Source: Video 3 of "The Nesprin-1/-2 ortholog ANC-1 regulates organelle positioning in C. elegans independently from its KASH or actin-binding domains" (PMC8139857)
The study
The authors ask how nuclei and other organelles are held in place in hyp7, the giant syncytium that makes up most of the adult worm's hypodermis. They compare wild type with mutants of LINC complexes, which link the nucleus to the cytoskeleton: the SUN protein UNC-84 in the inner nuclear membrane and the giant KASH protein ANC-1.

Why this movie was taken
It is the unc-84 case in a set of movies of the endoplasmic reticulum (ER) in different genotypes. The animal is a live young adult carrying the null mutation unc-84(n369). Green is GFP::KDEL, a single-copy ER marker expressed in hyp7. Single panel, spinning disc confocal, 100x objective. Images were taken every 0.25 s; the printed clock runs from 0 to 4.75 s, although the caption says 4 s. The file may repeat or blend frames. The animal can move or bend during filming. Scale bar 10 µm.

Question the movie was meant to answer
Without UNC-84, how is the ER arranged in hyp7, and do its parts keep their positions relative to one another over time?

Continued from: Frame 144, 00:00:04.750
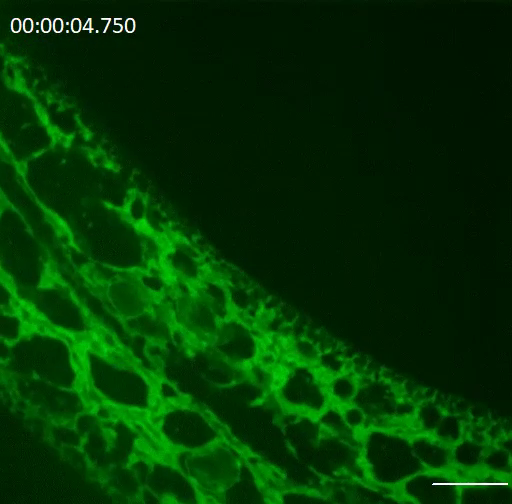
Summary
The hyp7 syncytium houses its nuclei and ER in one cytoplasm that deforms whenever the worm bends. In this unc-84 null, GFP::KDEL reports a continuous ER of dense areas and thin strands, packed around large unlabelled compartments and a probable nucleus. From 0 to 1 s the body swings 2-4 µm per exposure and bends: the flank beside the probable nucleus goes from nearly straight to concave, and by about 1.75 s its radius of curvature is roughly 140 µm. The worm then glides along that curve, nearly pauses at 2.25 s, resumes, and slows while pivoting at 4.75 s, probably driven by muscle. The repeated 1.000 s and 3.000 s frames are not pauses. The nucleus travels about 29 µm net, yet it and the compartments keep their neighbours, and the ER does not visibly tear or scatter.

Spacings change by 1-2% per step, but the changes accumulate, half to three-quarters of the largest ones within the first second. By the end several distances on the outer side of the bend and across the seam have grown by about 7-16%, while those along the concave flank have shrunk by about 5-8%. Bending explains most of this, with rolling or focus contributing, especially across the seam.

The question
Without UNC-84, the ER is an extensive, connected network around large compartments. Its parts keep their order and neighbours, but not exactly constant distances: the network deforms smoothly with the body. The frames at 0, 1.000, 2.250, 3.250 and 4.750 s show this, with the same compartments recognisable on both sides of the seam and the probable nucleus in the same ER pocket.

The study's other ER movies put this in context. Between exposures, patches of ER here typically depart from one smooth deformation of the tissue by only about 0.04 µm, and by at most about 0.16 µm in the early bend. The wild-type animal also gives about 0.04 µm, whereas the anc-1 mutant gives about 0.3 µm, with many patches no longer matching their previous form. The unc-84 ER therefore behaves like wild type, not like the unanchored case. These are single animals, filmed at slightly different intervals, with different movements and focus. A published commentary on this study reports that ANC-1 also sits on ER membranes and positions the ER largely without its KASH domain (PMC8139855), which fits, but this movie alone cannot tell ANC-1 tethering from crowding and lacks a marked cuticle.

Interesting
1. The ER shows regional strain, lengthening on the outer side of the bend and shortening along the concave flank. The syncytium may deform elastically with its cuticle and muscle. I am moderately confident, since the strain builds up with the curvature, though rolling could add to it. Volumetric imaging with cuticle and muscle markers through repeated bends would show whether the strain matches and recovers.

2. ER beside the large compartments, on the side of the seam away from the probable nucleus, looks like a diffuse mass at 0 s but shows parallel strands from about 1.25 s. Much of the field sharpens over the first 2 s, so a different depth coming into focus is the likelier explanation; stretching or microtubules aligning the ER is less certain. Z-stacks with a microtubule marker, with and without microtubule disruption, could separate these.

3. A hazy body 6-7 µm wide across the seam from the probable nucleus gains a thin rim during the first 1.25 s, and another smooth, hazy round one about 6 µm wide is in view at the start. Nuclei in the wild-type ER movie have the same rim and hazy interior, so either could be a nucleus, the first somewhat angular. Confidence is low to moderate, since a compartment overlain by ER could look similar. A nuclear marker, with a lipid droplet stain, would identify them and the dark compartments.

